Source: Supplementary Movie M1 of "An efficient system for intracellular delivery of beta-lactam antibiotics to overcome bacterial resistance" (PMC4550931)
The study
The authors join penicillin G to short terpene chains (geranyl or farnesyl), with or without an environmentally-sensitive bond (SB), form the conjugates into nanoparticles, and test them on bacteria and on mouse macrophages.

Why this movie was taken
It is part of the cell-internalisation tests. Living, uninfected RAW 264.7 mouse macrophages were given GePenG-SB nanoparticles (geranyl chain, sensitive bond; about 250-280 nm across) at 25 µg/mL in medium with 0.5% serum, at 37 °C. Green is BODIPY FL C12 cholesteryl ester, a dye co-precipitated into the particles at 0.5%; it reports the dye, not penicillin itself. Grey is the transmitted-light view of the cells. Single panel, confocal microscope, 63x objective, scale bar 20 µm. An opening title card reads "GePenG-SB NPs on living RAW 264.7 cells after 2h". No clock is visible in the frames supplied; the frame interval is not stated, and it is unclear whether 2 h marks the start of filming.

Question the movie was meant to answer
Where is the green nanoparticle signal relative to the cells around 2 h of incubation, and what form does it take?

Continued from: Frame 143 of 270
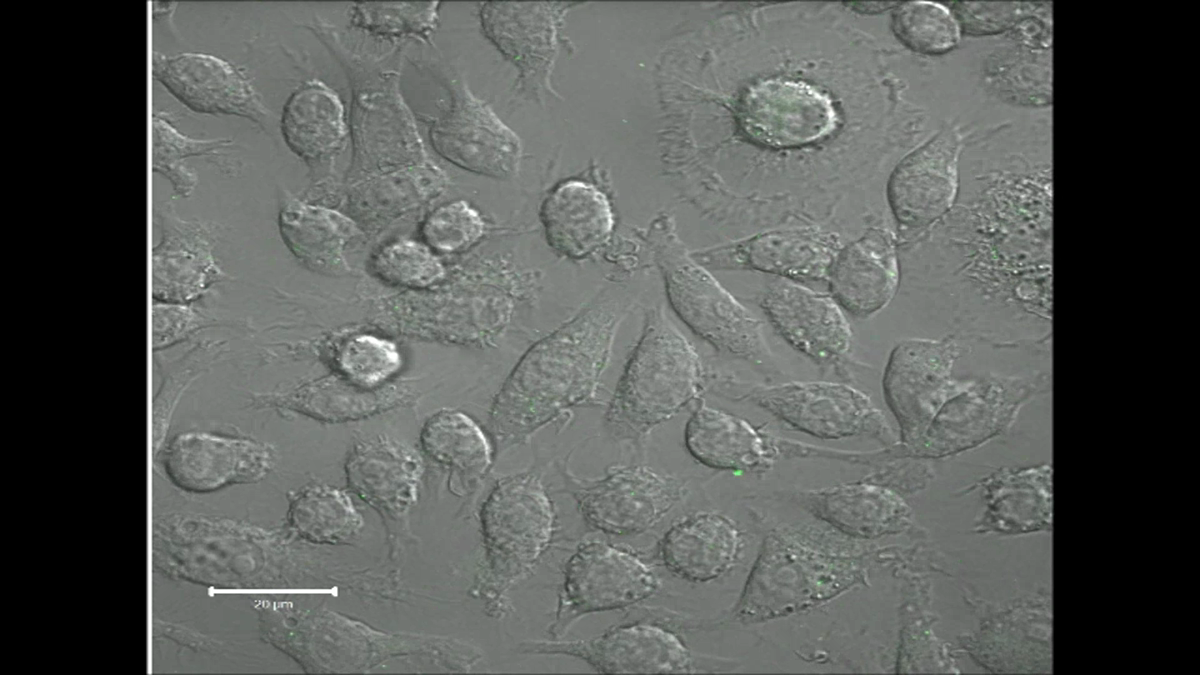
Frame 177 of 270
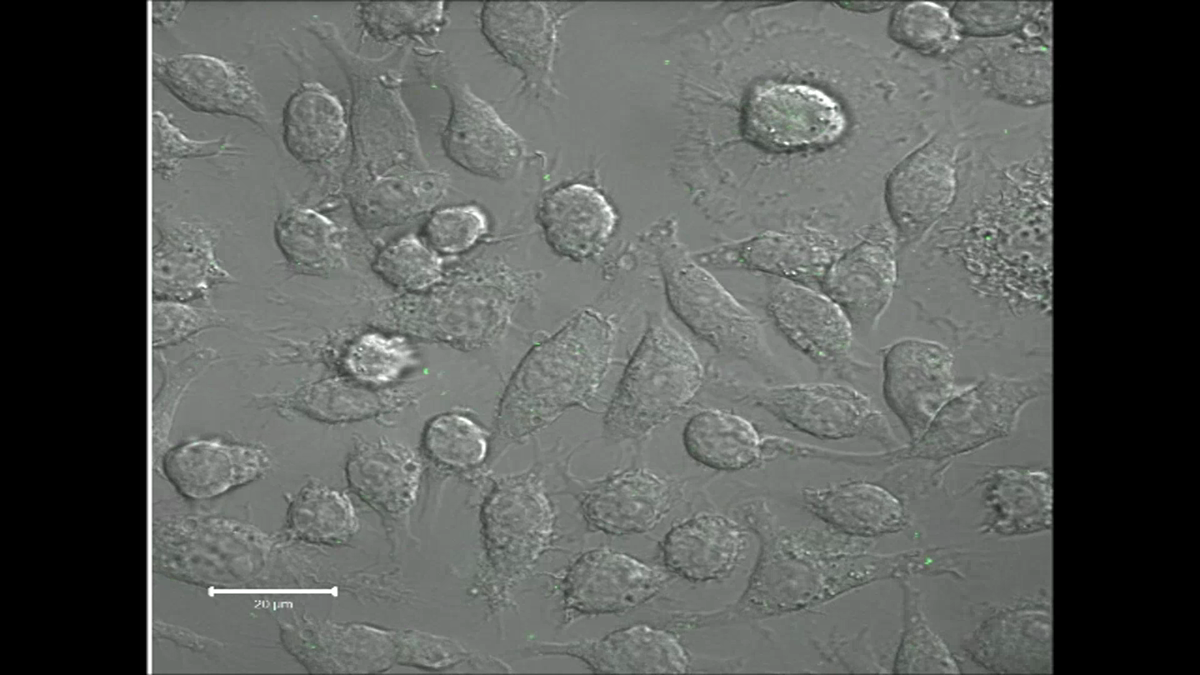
The macrophages keep reworking their actin edges, while the BODIPY signal they hold fades. Dots among the vacuoles of the granular and angular cells become fewer and fainter, and dots fall by about a third across the field, while particles outside cells still appear as brightly as before. Bleaching would produce exactly this contrast, because dye held in place is exposed repeatedly while free particles are replaced; focus drift or dispersal of dye could contribute. Fading of this kind does not show that the cells lost their cargo: the dot near the spindle-shaped cell's tip dims without leaving its place.

The domed cell's haze also weakens as its centre rounds and the smooth, signal-free oval is lost from view. The bright particle touching a cell edge soon disappears as that cell draws in its rough, vesicle-rich lobe and rounds up. Brief contact fits better than uptake, although engulfment out of focus cannot be excluded. A strand from a neighbouring cell comes away from the angular cell's process, and a bright dot over that process appears only in the latest image, so it may be a passing particle. The brightest rounded cell pushes out irregular lobes on one side, probably blebs or ruffles, and the pear-shaped cell swells at its top and then flattens again.

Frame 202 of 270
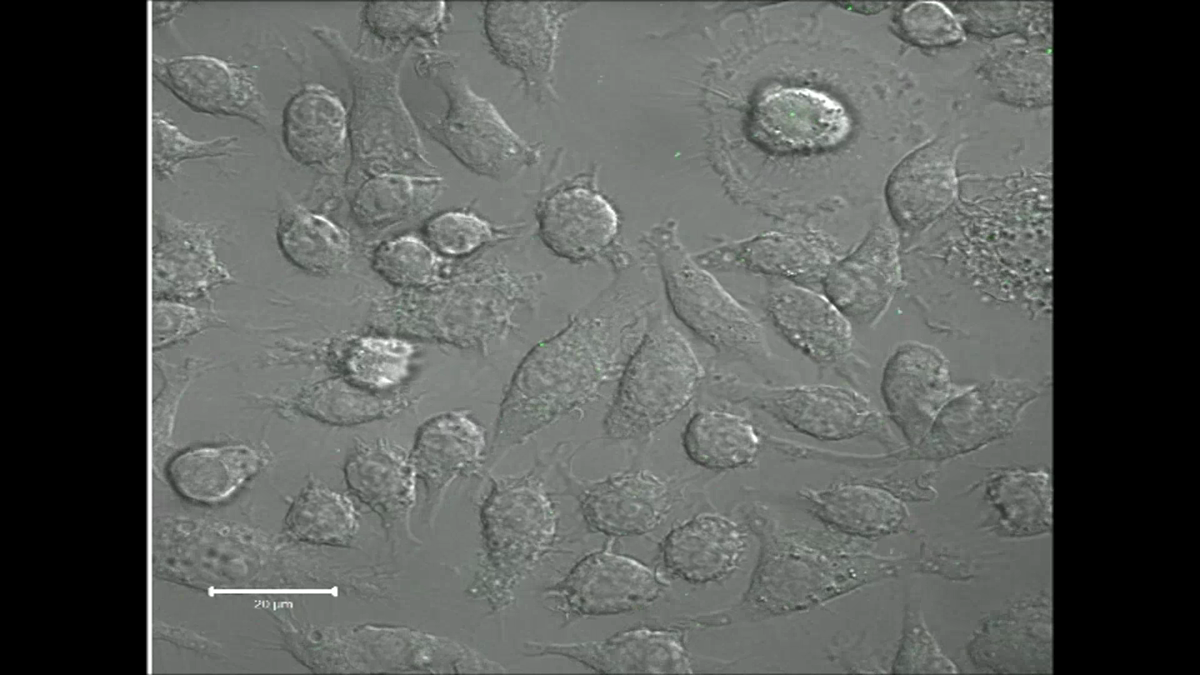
The macrophages keep switching between rounded and spread states, and free BODIPY-labelled particles still come and go around them. The small, smooth round cell among its lower neighbours flattens step by step, becomes textured and extends fine processes, so its rounding was reversible, probably through relaxed cortical tension and renewed actin-based adhesion. The upper of the two touching round cells grows a pointed process. Another rounded cell loses its link to a long tail, leaving a strand that may be a retraction fibre or a neighbour's process. The domed cell draws in one side of its thin skirt behind a ruffled fold while its centre becomes rounder and taller, probably by local loss of adhesion with actomyosin contraction.

One dot stays at the upper margin of an elongated central cell throughout, while brighter particles near the lobed cell vanish. This fits adhesion to the membrane or a vesicle just beneath it, but no entry is visible. The dot over the angular cell's process is gone in the next image, as a passing particle would be. Faint dots remain among the granular cell's vacuoles, but the angular cell keeps only a weak glow. The domed cell's haze goes on weakening, and within it one discrete dot now stands out and stays near its centre, more like a held vesicle or lipid droplet than freely spread dye.

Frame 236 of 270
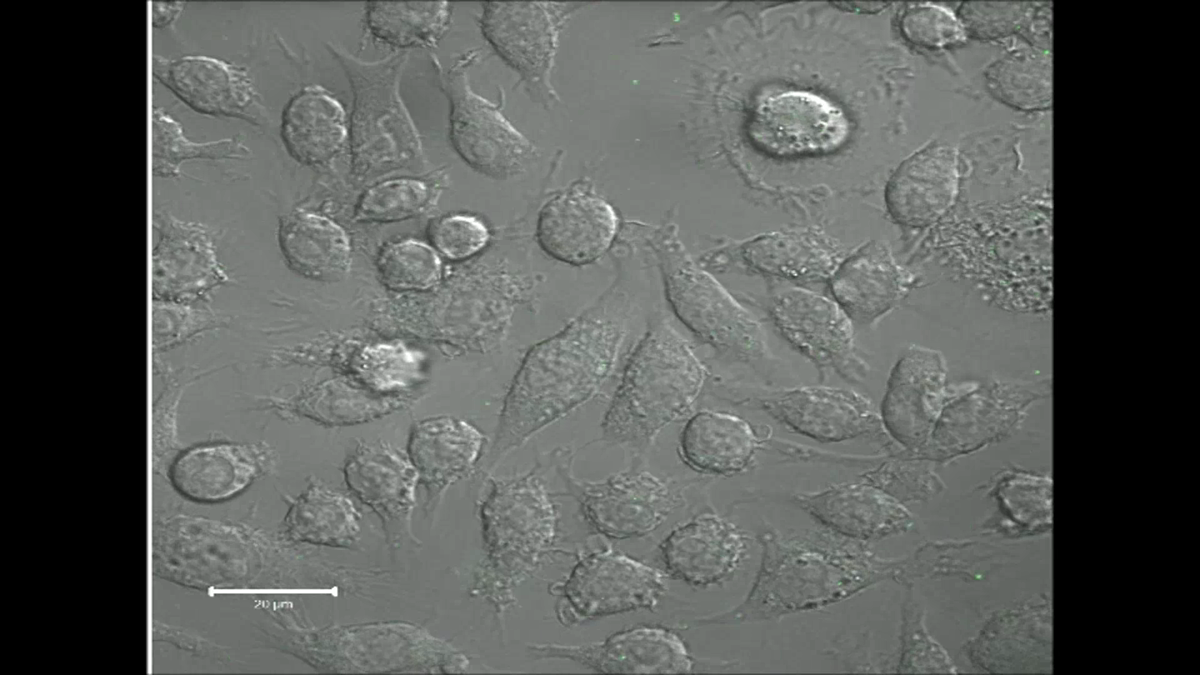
The macrophages keep cycling between spread and compact shapes, while BODIPY-labelled particles still pass between them without a visible entry. The touching round cell that had grown a pointed process draws it back in and becomes small and smooth. The flat cell above the pair gathers into a compact oval, and two cells beside the granular one shorten and broaden. The domed cell's skirt withdraws further on one side. Rising actomyosin tension with loss of adhesion would explain these contractions. The brightest cell continues to rework its lobes.

The domed cell's haze continues the gradual decline seen since the middle of the movie, while dark vacuoles or droplets stand out more clearly around its centre; its central dot holds its place through most of the stretch and then dims in the last images. Bleaching is the simplest reading, with dye dispersal or a focus shift possible, so this does not demonstrate release. The dot on the elongated central cell holds its place for most of the stretch and then fades, so it was firmly attached or just inside, and its loss could be bleaching, detachment or a change of depth. Bright particles appear and vanish outside cells; one now lies by the end of a long process beyond the angular cell, where contact or chance overlap is possible.

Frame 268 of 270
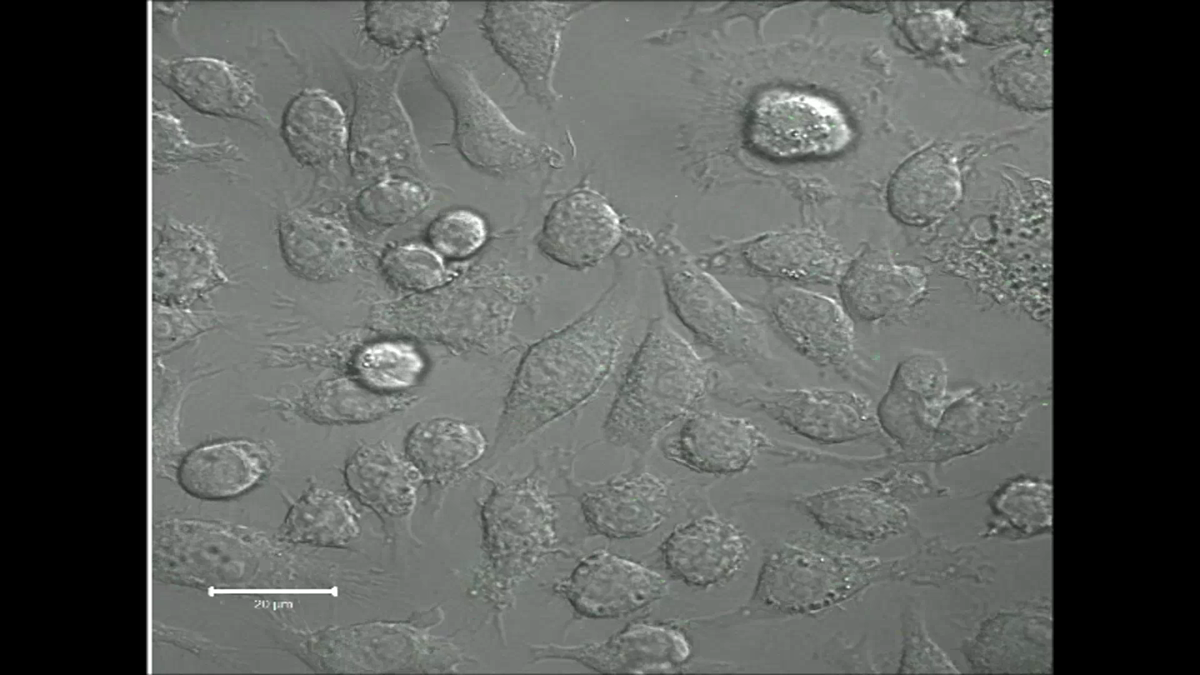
The macrophages are still changing shape at the end of the movie, so they remain active while carrying little visible BODIPY signal. The brightest cell withdraws its lobes and becomes a smoother sphere, and the upper of the touching round cells bulges briefly before rounding again. The domed cell draws the fold on one side of its skirt closer still, while the rest of the skirt stays spread. In contrast, the compact oval cell above the pair flattens, and the rounded cell beside the spindle-shaped group grows a rough, broader edge. Each cell is probably shifting its own balance between cortical actomyosin tension and adhesion.

The particle near the angular cell's process soon vanishes, as do bright ones appearing elsewhere between cells, so free particles are still passing through. Faint specks remain over several cells. The domed cell's haze does not recover and is at its weakest, but the discrete dot within its centre is bright again at the same place in the cell, so its earlier dimming was a focus or video effect and that dye is held.

Overall, punctate cell-associated dye that stays in place makes uptake plausible, but the movie captures no clear entry and cannot identify lysosomes or penicillin release.

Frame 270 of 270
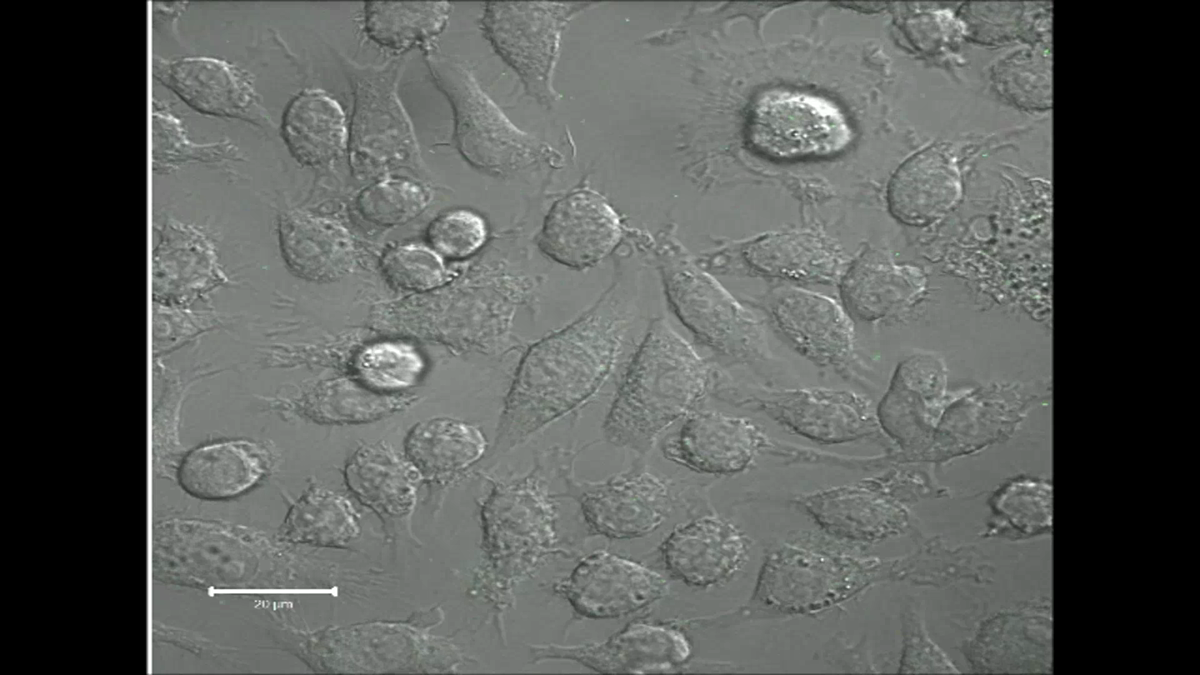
The macrophages show no change here because these last frames repeat a single microscope image, so no biological time passes and no new protrusion, contraction or particle entry could be seen. The few BODIPY dots that become slightly clearer do so because the picture sharpens, and they should not be read as new binding or movement.

Small specks still lie among the granular cell's vacuoles, and a few stand out within the domed cell's centre, including the one held there over many images. The domed cell's specks make crowded vesicles or lipid droplets a somewhat better explanation for part of its earlier haze than evenly released dye, though its thickness and possible autofluorescence still limit that reading. The cells do end with much less visible signal than they began with, probably mostly through bleaching. Uptake remains plausible but undemonstrated, and the fate of penicillin is unseen.

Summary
RAW 264.7 macrophages take in particles by actin-driven engulfment or endocytosis and usually move that cargo toward lysosomes. GePenG-SB is presumably meant to use this route to bring penicillin inside and release it there. No clock or frame interval is given, so I use frame numbers. The title card fills frames 1-90 and is not incubation time; after it, a new microscope image comes about every third frame, so the cells are seen in about 60 images.

At frame 91, BODIPY dye appears as small dots over many cells, richest among the vacuoles of the granular and angular cells, with a patchy perinuclear haze in one domed cell. By frames 96-98, most particles between cells have changed position while about two-thirds of the dots over cell bodies are still in place. From 97 to 143, cells ruffle, round and retract, the granular cell spreads a wide fringe, and vacuole-associated dots persist. From about 150 the cell-held dots and haze fade steadily, while free particles stay as bright as at the start; bleaching is the likeliest cause, with focus or dye dispersal possible. From 177 to 268, cells reversibly round and flatten, and the domed cell withdraws one side of its skirt, probably by shifting actomyosin tension and adhesion. Faint specks remain at the end. No entry is visible.

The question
The movie answers partly. The dye is mainly punctate: dots lie over cell bodies, among vacuoles, at cell edges and in the medium, without a continuous membrane rim. Frames 91 and 108 show this best. The domed cell adds a haze that spares a smooth oval area, probably the nucleus, and later resolves into a few specks. Dots staying in cells while free particles exchange make internalised vesicles plausible: between frames 93 and 98, 50 of 74 dots over cell bodies were matched within about 1 µm, against 2 of 14 elsewhere. However, one projected view cannot exclude surface binding, and lipid droplets could hold the cholesteryl ester. Later fading limits how long retention can be followed but does not show loss of cargo. The same particles filmed after 5 h in a companion movie give many more dots inside cells around the nucleus, which fits continuing uptake, although a different field and unknown settings prevent a strict comparison. The movie does not show entry, identify a compartment or locate penicillin, and it cannot establish timing relative to 2 h.

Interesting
First, dye is unevenly shared, with more dots in the vacuole-rich granular and angular cells. These cells may be more endocytic or richer in lipid droplets. I am fairly sure of the early unevenness but unsure of its cause. Dextran, LysoTracker and a neutral-lipid dye, imaged in depth with uptake inhibitors, would separate these options.

Second, the domed cell is far more widely spread than its neighbours, with a thick centre whose haze declines to less than a quarter of its starting level while one dot stays put. It could be polyploid, multinucleate or differently activated. Its shape and one-sided retraction are clear, but its identity is a guess, and part of the haze may be autofluorescence. DNA and membrane stains, activation markers and dye-free controls would test this.

Third, several cells round and flatten again, for example the smooth round cell before frame 202. This could be normal adhesion cycling or a response to particles, low serum or illumination. Reversibility is well supported; cause is unknown. Compare untreated and empty-particle controls at lower light, with actin and myosin reporters and a viability dye; a fixed field with no particles left in the medium would also measure bleaching.

